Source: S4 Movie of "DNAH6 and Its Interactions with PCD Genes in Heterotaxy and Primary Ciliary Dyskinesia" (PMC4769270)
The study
The authors look for cilia genes involved in heterotaxy, a birth defect of left-right body patterning, and in primary ciliary dyskinesia, an airway disease. They test the gene in zebrafish embryos by injecting antisense morpholinos (MO) at the 2-cell stage, and in cultured airway cells.

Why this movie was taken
Kupffer's vesicle is the zebrafish structure with motile cilia that is used in left-right patterning. Fluorescent 0.20 µm latex beads were injected into the vesicle of living embryos at 6-8 somites to follow fluid movement. Top row: embryo given control MO (Ctrl MO). Bottom row: embryo given dnah6 MO; which of the two dnah6 MOs is not stated. Left: DIC (transmitted light) view; right: epifluorescence view, in which the bright signal is the beads. Methods give 15 frames per second for flow movies; no clock is printed and playback speed is not stated. Scale bars 10 µm; their lengths differ between rows, so the magnification differs.

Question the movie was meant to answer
How do beads inside Kupffer's vesicle behave over time in a control MO embryo and in a dnah6 MO embryo?

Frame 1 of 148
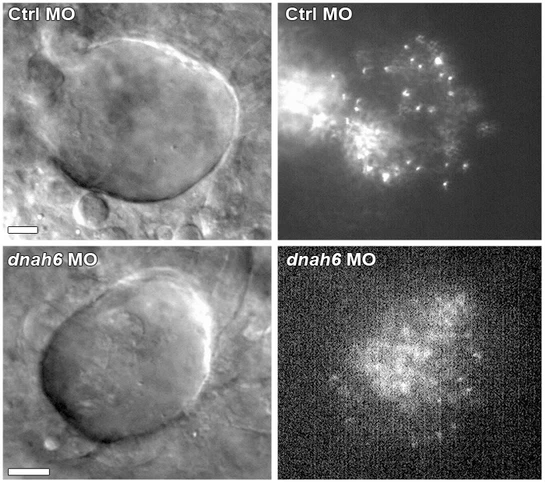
Kupffer's vesicle is a transient, fluid-filled sac near the tail end of the embryo, enclosed by an epithelium whose cells mostly carry one motile cilium each. From other work, these cilia are tilted and rotate, and they are more crowded in the dorsal-anterior part. Together they drive a circulating flow, counterclockwise in dorsal view (PMC4980428), that helps restrict Nodal signalling to the left side. Dnah6 is a dynein heavy chain of the inner arms (PMC11274998), among the ATP-driven motors that bend the axoneme. The experiment asks whether the vesicle still moves its fluid when dnah6 is knocked down; the beads report flow, since the cilia are not resolved here.

Both embryos have built a closed vesicle with a smooth wall, so knockdown did not prevent lumen formation in this embryo. By the scale bars, the control lumen is roughly 60 µm across and the morphant's about 40 µm, a difference that one embryo of each cannot attribute to dnah6.

Control beads are scattered through the lumen as separate points, some arc-shaped or speckled, probably because they lie out of focus; the dense mass at one side extends beyond the lumen and is probably injected beads outside it. The morphant's beads form a dim central haze with few distinct points. A single frame cannot establish flow in either.

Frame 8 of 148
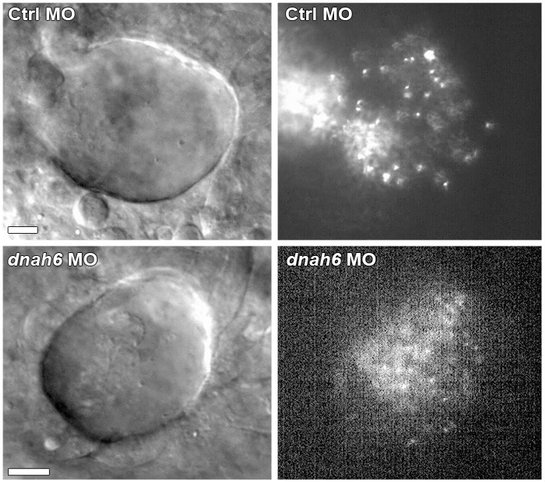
The control vesicle is moving its fluid in a coordinated way. Beads along one side of the lumen, including the brightest cluster, move together along the wall. Several beads on the adjoining and opposite sides continue the same turn, so the overall sense is counterclockwise as viewed, matching the known dorsal-view pattern if this is a dorsal view. The brightest cluster covers about 4 µm, or roughly 8-9 µm/s if playback is real time. Brownian motion could carry a 0.2 µm bead almost as far in this time, so the shared direction is the better evidence for ciliary drive. Other beads and the dense mass stay put, probably stuck to the epithelium or outside the flow.

The morphant shows no comparable circulation, but its fluid may not be still. One bead follows the lower wall for about 2.5 µm, and others by the side wall rise 1.5-2 µm. Both directions match the control's turn, and taken together the beads there advance at about 3 µm/s. Single steps of this size are diffusive, and the upper wall shows no such turn, so any drive is weak and local. Ciliary beating itself is still unseen.

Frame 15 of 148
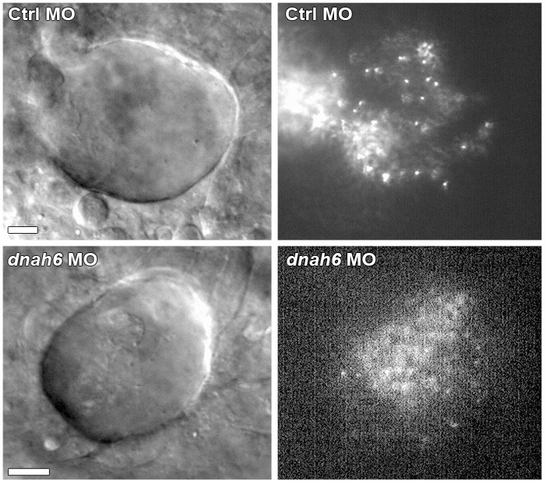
The control vesicle keeps its fluid turning counterclockwise as viewed, and the turn now shows at more places along the wall. One bead and the diffuse group beside it advance up the far wall, passing close to a bead that stays fixed. Downstream, the bright cluster and smaller beads near it move a few micrometres around the bend, following the epithelium. Beads in the middle move in less consistent directions, as expected where circulation is slow and Brownian motion weighs more. One bead sharpens near the wall and then fades, and the bright cluster blurs, so beads probably also travel in depth. That fits a three-dimensional flow, though diffusion could contribute.

The morphant still shows no vesicle-wide rotation. Two faint beads near one edge drift about 2-3 µm the same way, but diffusion could give that displacement in roughly half a second if playback is real time. Weak residual flow therefore remains possible; whether its cilia are immobile, weak or uncoordinated cannot be told here.

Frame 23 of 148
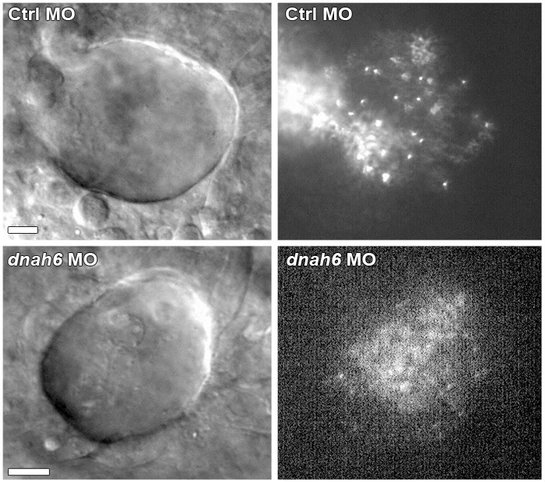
The control's cilia keep driving the counterclockwise turn, and individual beads now show the drive more clearly. One bead runs along the lower wall about 4 µm in five frames before blurring, roughly 12 µm/s if playback is real time. Diffusion in watery fluid would typically give under 2 µm in that time, and the bead's steps keep one direction. Farther round, blurred beads rise along the side wall toward a bead that stays fixed, probably stuck to the epithelium. The large cluster shifts slightly onward and defocuses into a speckled patch, so it is probably changing depth.

The interior fluid moves less simply. Two central beads drop together by about 3-4 µm while a bead below them rises, as could happen if the flow differs with depth, though Brownian motion contributes.

The morphant still has no vesicle-wide vortex. Its haze keeps the same fine pattern, so most of those beads are probably immobile, perhaps stuck to the epithelium, and cannot report flow. The freer points between the haze and the lower and side walls are more informative: together they shift in the control's sense at about 4 µm/s, beyond what undirected diffusion would be expected to give, although each one moves only 1-2 µm and several fade.

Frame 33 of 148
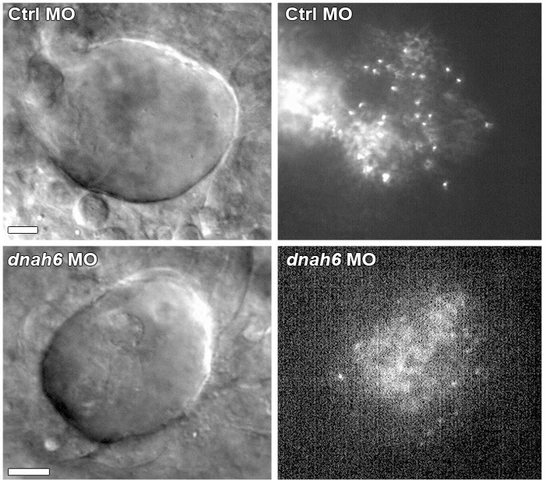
The control's cilia are driving a sustained counterclockwise stream (as viewed), and this interval gives the clearest tracks so far. One bead rises past the bead stuck on the side wall and covers about 13-14 µm, roughly 20 µm/s if playback is real time, slowing as it rounds the bend. A bead ahead of it goes about 7 µm along nearly the same route, so the follower ends close to where the leader began. Diffusion would typically give only 2-3 µm in that time. Lower in the lumen, two beads drift 5-7 µm toward the side wall, while a pair in the upper lumen moves 2-3 µm the opposite way, as one vortex with a slower interior would produce.

The morphant shows no matching stream. Its edge point holds within about 1 µm, less than a free bead should diffuse, so it is probably stuck and cannot report flow. Other faint points come and go or shift slightly without a common path.

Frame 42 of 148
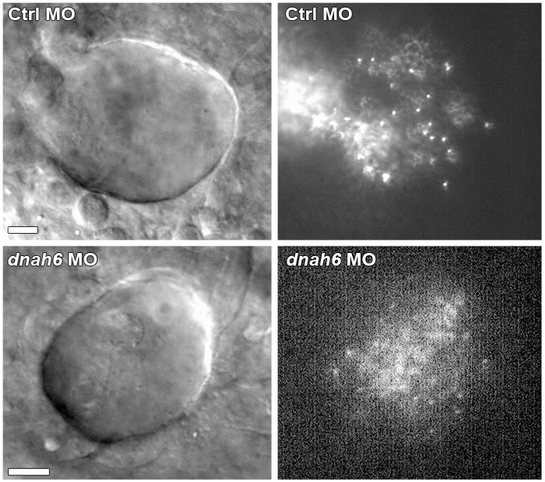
The control's cilia keep the vortex turning, and the interior beads now show its return path. One bead drops steadily from the upper lumen toward the centre, about 7 µm or roughly 12 µm/s if playback is real time, several times what diffusion would typically give, and other central beads sink about 3 µm. Lower beads shift toward the side wall, a blurred cluster climbs beside the stuck bead, and the upper pair moves about 2.5 µm onward. The circulation therefore looks closed, with its axis probably displaced toward that side wall, perhaps because ciliary drive is uneven.

The morphant still lacks a vesicle-wide turn. Its edge point creeps about 1.6 µm and blurs, so it may be loosely tethered, not firmly stuck. A neighbour sinks about 2.5 µm along the same wall while a point near the opposite wall rises about 3 µm. Both moves fit a control-like turn, but points by the upper wall drift about 1 µm the other way. Each distance is close to diffusive, yet the lower and side-wall points share one direction at about 3 µm/s, which favours weak local streams.

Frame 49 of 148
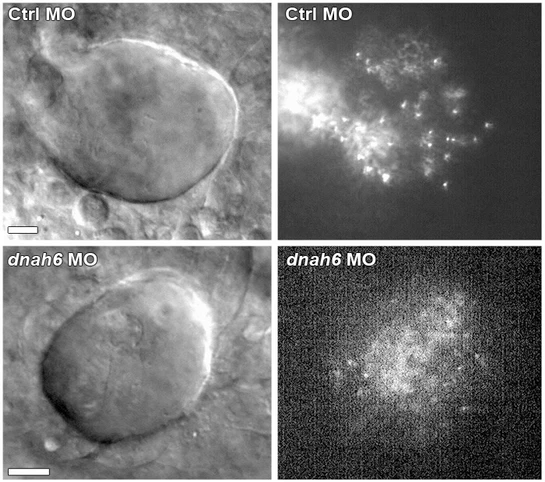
The control vesicle's flow carries fluid across the lower lumen and feeds it into the stream along the side wall. Three lower beads advance about 3-5 µm toward that wall in nearly the same direction, roughly 7-11 µm/s if playback is real time; two of them close up because the rear one travels faster. Ahead of them, a blurred group draws out into a line ending near the stuck bead, as expected if its beads sit where flow speed changes with position or depth. Farther round, another blurred group rises about 5 µm and a bead at the upper bend turns inward about 4 µm, while a central bead moves about 4 µm toward the side wall. The same vortex thus persists.

The morphant's visible beads move less. One edge point sinks about 2.4 µm and a point at the opposite edge shifts upward and inward by a similar distance. That pairing could reflect weak residual turning in the control's sense, but diffusion alone gives about 2 µm and the points blur between positions.

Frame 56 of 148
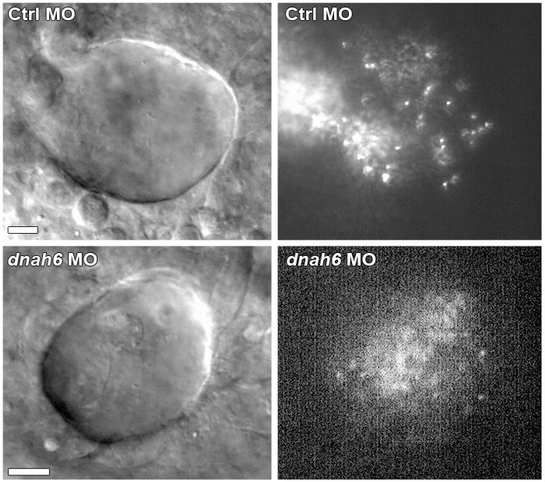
The control's cilia keep the vortex turning, with its fastest visible stretch here along the lower wall. A bead there passes one that stays fixed, probably stuck to the epithelium, and covers about 8-9 µm, near 20 µm/s if playback is real time. Deeper in the lumen, a pair drifts only about 4.5 µm the same way, and one central bead moves about 1 µm, as expected if speed falls toward the vortex axis. At the upper bend, the blurred group splits: one part sharpens and travels inward while another stays near the wall. This separation suggests that the flow also varies with depth, though beads attached to the wall could contribute. A bead farther along the upper wall continues about 6 µm onward.

The morphant still shows no shared turn. Points at both edges shift about 1 µm, within diffusion. A lower edge point appears about 5 µm from its earlier position, but without a reliable track it may be another bead coming into focus.

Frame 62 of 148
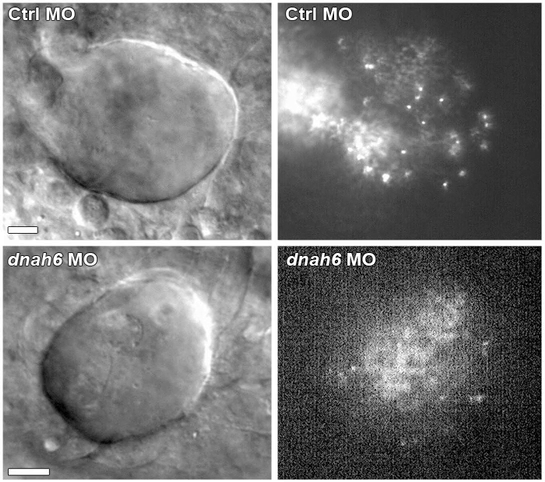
The control's cilia keep the vortex going, and neighbouring beads again differ in speed. Along the lower wall, a blurred bead pulls about 3 µm away from the stuck bead it has passed and comes into focus, while a lower-lumen group drifts nearly 5 µm toward the side wall, roughly 12 µm/s if playback is real time. The string of beads there bunches up against the stuck bead, and one bead beyond it rises roughly 8-10 µm before blurring into a diffuse group. In the upper lumen, beads move only 2-3 µm inward, one in small, steady steps; the two most central beads shift under 2 µm, consistent with slower flow near the axis.

The morphant still shows no shared turn. One edge point rises about 2.4 µm, the direction a weak control-like rotation would give, but diffusion allows about 2 µm and the clearest point at the opposite edge moves under 1 µm. A faint new point below the haze may simply have entered focus.

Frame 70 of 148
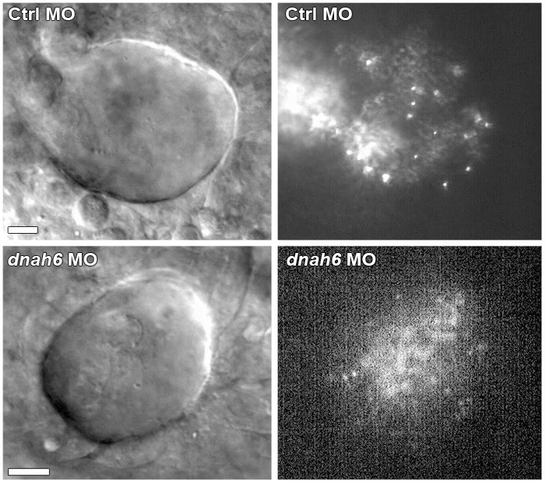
The control's cilia keep the vortex turning, and the interior beads now outline its axis. Around a point slightly nearer the side wall than mid-lumen, one bead rises inward, three beside it shift across or down by 2-3 µm, and a fourth moves steadily about 5 µm down and toward the side wall. Diffusion alone could produce the smaller steps, but their directions fit one counterclockwise turn, supporting the displaced axis suggested earlier. Farther out, a bead emerging from the blurred group runs about 7 µm in five frames toward the stuck bead, near 20 µm/s if playback is real time. The bead past the lower-wall stuck bead now advances only about 2 µm, so drive or bead depth probably varies along the wall.

The morphant gives mixed evidence. A point at one edge sinks about 1.5 µm and a blurred lower point moves about 2.3 µm toward the side wall and up, both in the control's sense, while a point by the side wall sinks against it. All of these distances are near-diffusive, so the interval neither adds to nor removes the earlier hint of weak local flow.

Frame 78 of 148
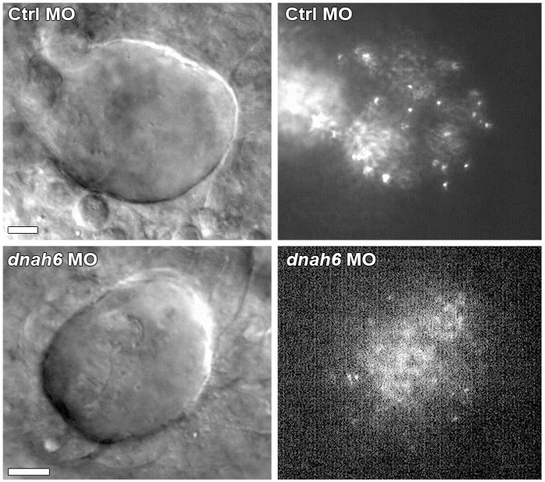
The control's cilia keep the vortex turning, and two beads show successive legs of the circuit. A lower-lumen bead heads toward the side wall in steady, nearly straight steps, covering about 7 µm (roughly 14 µm/s if playback is real time). Farther round, a bead passes just inside the stuck one and rises about 8 µm, with another about 5 µm ahead of it. Diffusion would typically give about 2 µm, so ciliary drive dominates here. On the central side of the vortex axis, two beads sink only about 2.5-4 µm, fitting the slower return flow. One bead by the lower wall wanders about 1.5 µm without progress, so it is probably tethered or lies in fluid sheltered from the main stream.

The morphant still shows no vesicle-wide turn, and its walls disagree. A bead near the upper wall drifts about 2 µm toward the side wall, against a control-like rotation, while two points nearer the side wall rise 1.5-2 µm, with that rotation. The paired points at the opposite edge shift only about 1 µm. These distances remain near-diffusive, but opposing local streams would also fit.

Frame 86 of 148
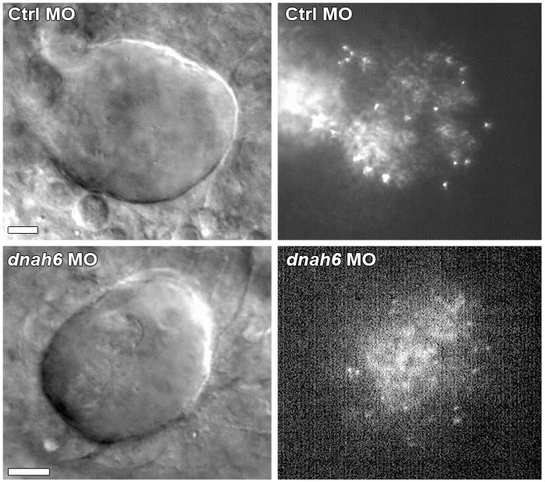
The control's cilia keep the vortex turning, and beads at successive points show fluid passing from one side of the lumen to the other. Two beads ride up the side wall just inside the stuck bead, the better-followed one covering about 11 µm, near 20 µm/s if playback is real time. Upstream, a lower-lumen bead moves only about 4 µm toward that wall, while its neighbour, which advanced in the last interval, now stalls within about 1.5 µm. It may have reached slower fluid or caught on the epithelium. At the far end of the upper wall, a blurred group sharpens into separate beads that spread a few micrometres onward around the bend. Beads nearer the centre sink 2-3 µm, fitting slower return flow.

The morphant again moves differently from the control. The bead near its upper wall keeps drifting toward the side wall, another 2.4 µm, and a neighbour moves about 1.8 µm the same way. The paired points at the opposite edge rise about 1.5 µm. All of these moves run against a control-like rotation. The upper bead has now held its course over two intervals, which favours weak local flow there, while the pair's reversal looks more like diffusion or loose tethering.

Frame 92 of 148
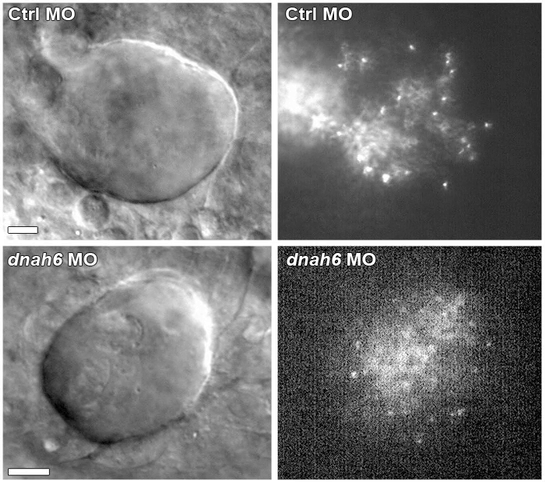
The control's cilia keep the vortex turning, and beads on two adjoining legs show the stream rounding the upper bend. Just below the bead stuck on the side wall, one of a close pair rises about 7 µm while its partner lags, so speed differs even between near neighbours. Farther round, a bead turns the bend in steady steps of about 5 µm in total (roughly 13 µm/s if playback is real time). Another leaves the blurred group and travels inward along the upper wall at closer to 20 µm/s. Near the presumed axis a bead shifts only about 1.5 µm. On its central side one bead sinks about 2.5 µm while a neighbour rises as far, so return flow, depth differences and diffusion probably mix there. The bright lower-wall cluster stays put, so it is probably stuck.

The morphant still shows no shared turn. Points at opposite edges shift about 1 µm, a lower pair changes orientation without advancing together, and one point below the haze drifts about 2 µm, all within diffusion.

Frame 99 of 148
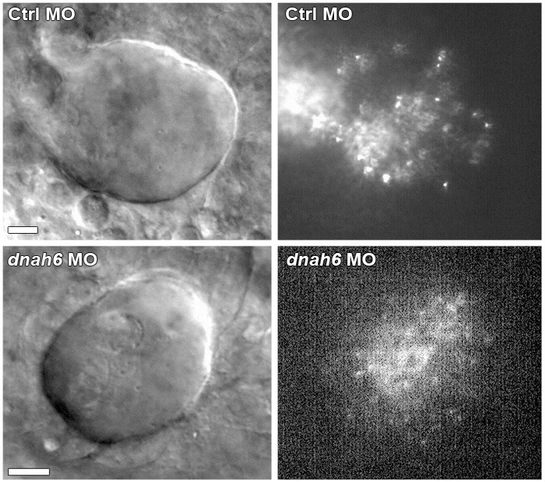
The control's cilia keep the vortex turning, and the flow closes gaps between beads as it rounds the upper bend. There, a trailing bead advances about 5 µm in small, steady steps (roughly 10 µm/s if playback is real time) while its leader covers about 3 µm, so nearby fluid layers move at different speeds. Farther along the upper wall, a bead goes another 4-5 µm but swells into a diffuse patch, so it probably also changes depth. A bead climbing just inside the stuck one slows to about 4 µm over the last five frames, while those following it blur into a group. Nearer the axis, one bead edges about 2 µm inward and another on the return side sinks about as far, fitting the slower interior flow already inferred.

The morphant has no vesicle-wide turn, but three points near its side wall rise together by about 1.3-2.3 µm, in the control's sense. One near the upper wall drifts about 1.8 µm toward the side wall, against it, and the haze stays fixed. Each step is near-diffusive; the shared rise hints at weak local drive.

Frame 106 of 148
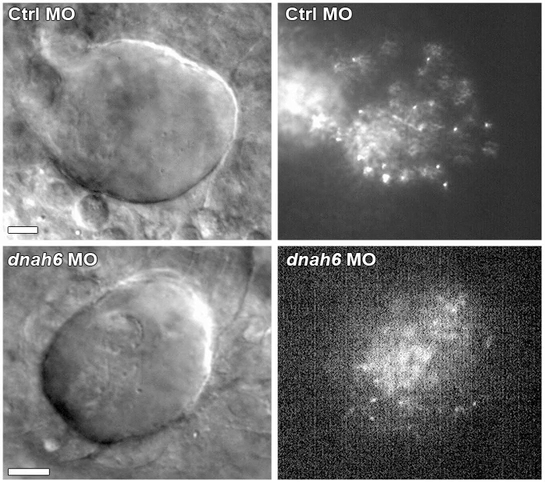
The control's cilia keep the vortex turning, and beads on several legs move together in its counterclockwise sense. In the lower lumen, a newly focused bead runs about 3 µm in three frames toward the lower part of the side wall (roughly 15 µm/s if playback is real time), and a neighbour starts the same way before blurring. A mid-lumen bead and a blurred group ahead of it drift 3-4 µm toward the side wall. At the upper bend, a bead continues about 4 µm inward in steady steps. Nearer the axis, one bead edges only about 2-2.5 µm inward and down.

A line of signal and a point near mid-lumen appear together and then stay put. They probably entered focus rather than being carried there, and the line is too steady to be a bead's motion trail.

The morphant's beads near the lower and side walls now move with one another more clearly. Several that sharpen there advance 1.3-2 µm along the walls in the control's sense, together about 3.5 µm/s if playback is real time, more than undirected diffusion would be expected to give. The haze and the upper wall do not join them, so this is a weak local stream, not a vesicle-wide turn.

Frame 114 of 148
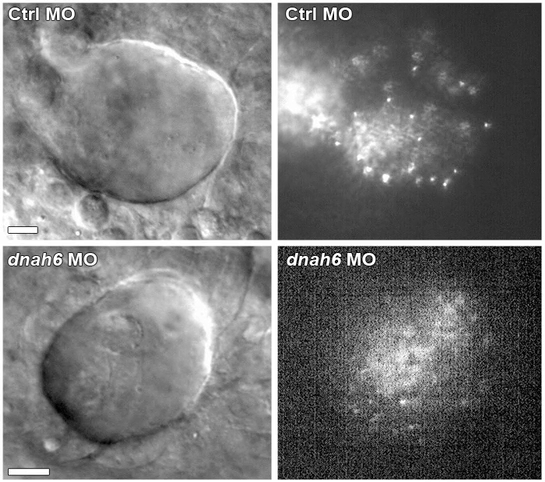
The control's cilia keep the vortex turning, and beads on opposite sides of its axis now move in opposing directions at the same time. Along the lower wall, one bead passes the stuck bead and advances about 6 µm toward the side wall (roughly 11 µm/s if playback is real time). Mid-lumen, a bead nearer that wall drifts about 3 µm the same way while blurring. On the return side, two interior beads sink about 2.5-3 µm in steady steps. The smaller displacements are near-diffusive, but their persistence and shared sense favour flow. Two beads in the upper lumen travel inward together, the outer by nearly 4 µm and the inner by 2.5 µm, as expected if speed falls toward the axis. The line of signal seen in the last interval fades, which fits its having left focus.

The morphant still shows no shared turn. One point below the haze stays within about 0.5 µm, so it is probably attached or confined, and the edge points mostly fade without travelling.

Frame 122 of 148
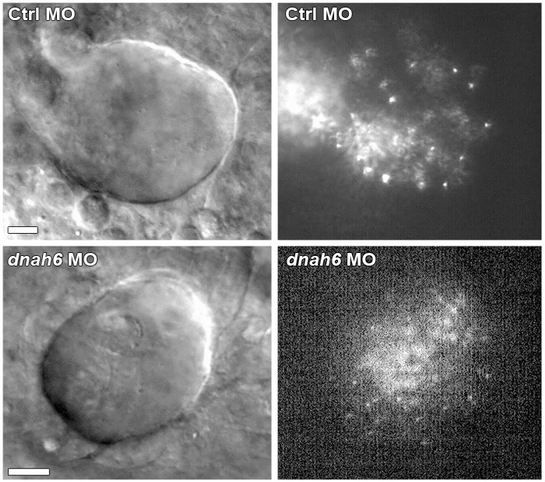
The control's cilia keep the vortex turning, and one bead now shows fluid passing from the lower wall onto the side wall. The bead that earlier passed the lower-wall stuck bead first moves outward, then curves upward with the epithelium, covering about 5 µm (roughly 9 µm/s if playback is real time). Farther round, a bead climbs about 5 µm into the upper bend while its neighbour, closer to the wall, rises only about 2 µm, so flow again varies over short distances or depths. Inside the vortex, one bead sinks about 5 µm while another curves down and toward the side wall by a similar distance. Their steady progress, well above typical diffusion, gives stronger evidence for return flow than the 2-3 µm shifts noted before.

The morphant still shows no vesicle-wide turn. Two points below the haze creep about 1-2 µm the same way along the lower wall, in the control's sense, while two near the upper wall drift 1.3-1.7 µm toward the same side wall, which opposes it there. Steps this small are within diffusion. Other points sharpen around the lower and side edges, probably through a change in focus, not delivery by flow.

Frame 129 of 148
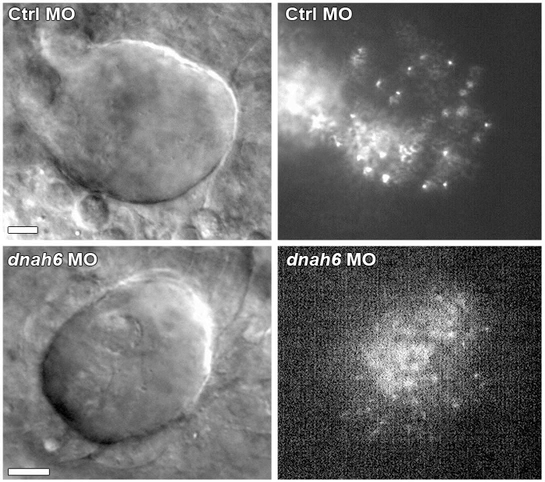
The control's cilia keep the vortex turning, and the bead that came off the lower wall now joins the side-wall stream. It climbs about 8 µm to just below the stuck bead while blurring, roughly 18 µm/s if playback is real time, about twice its earlier pace. It has probably moved into faster fluid or changed depth. A bead deeper inside moves about 5 µm toward the same wall in steady steps, and one at the upper bend rises and turns inward about 3 µm, so speed still varies between neighbouring paths.

On the return side, what looked like one bead separates into two: one edges about 2.5 µm upward and inward, against the expected sinking, while the other barely moves. Different depths or diffusion could explain this. Beside the lower-wall stuck bead, a blurred group sharpens with little advance.

In the morphant, three points in the lower lumen advance 1-2.6 µm in the control's sense, together about 2 µm/s if playback is real time, roughly a tenth of the control's fast stream. A point at the side wall drifts inward by 2-3 µm and the upper side stays put, so there is still no vesicle-wide turn. The lower points' common direction fits weak local flow, though each step is near the diffusive range.

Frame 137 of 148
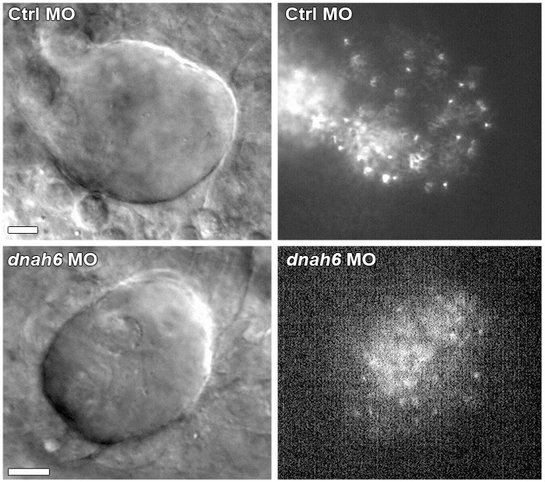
The control's cilia keep the vortex turning, with fast fluid against the side wall and slower fluid just inside it. The side-wall bead that lay below the stuck one passes it and rises about 10 µm (near 18-20 µm/s if playback is real time). Meanwhile a bead farther inward curves about 5 µm up and away from the wall. From the lower lumen, a bead blurs into a group that heads toward the side wall, its leading part about 9 µm on.

Along the upper wall, one bead moves steadily inward about 5 µm and another at the far end about 6 µm, but a bead between their paths hardly moves. It is probably at a slower depth or attached. A point newly visible above the stuck bead edges outward and down about 2-3 µm, against the stream, within reach of diffusion or a depth change.

The morphant still shows no vesicle-wide turn. Two points near its upper wall drift about 1.5-2.4 µm toward the side wall, against a control-like rotation, while a side-wall point shifts about 1.5 µm and lower points are hard to follow. The upper wall therefore again departs from the control's pattern, though by near-diffusive distances.

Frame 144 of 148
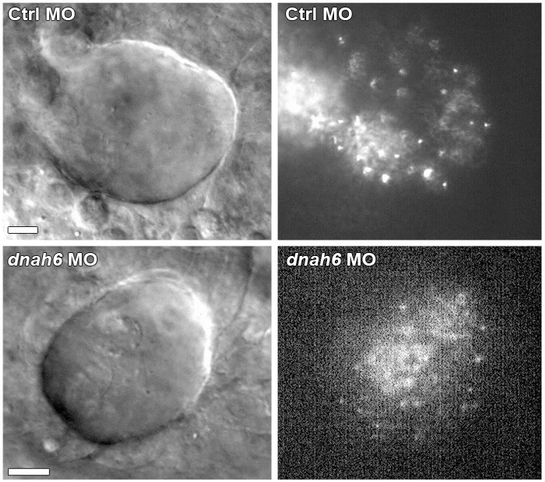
The control's cilia keep the vortex turning, and beads advance together along its lower and side legs. The bright, blurred cluster in the lower lumen moves about 6 µm outward and toward the side wall in steady steps (roughly 12 µm/s if playback is real time), sharpening as it goes, so it probably also changes depth. Behind it, a bead leaves the stuck cluster on the lower wall and covers about 6 µm in five frames, near 19 µm/s, before blurring. At the upper bend, two beads rise and turn inward 4-5 µm, while some beads farther along the upper lumen hold within about 1-2 µm, probably at slower depths or attached.

The morphant still has no vesicle-wide turn, but one side-wall bead rises about 4 µm in consistently upward steps, roughly twice typical diffusion. This is its clearest single track in the control's sense and fits the weaker drift already seen along that wall. Points near the upper wall again move about 1 µm the other way, and those at mid-lumen stay nearly still. Some cilia may therefore retain drive without joining it into one circuit.

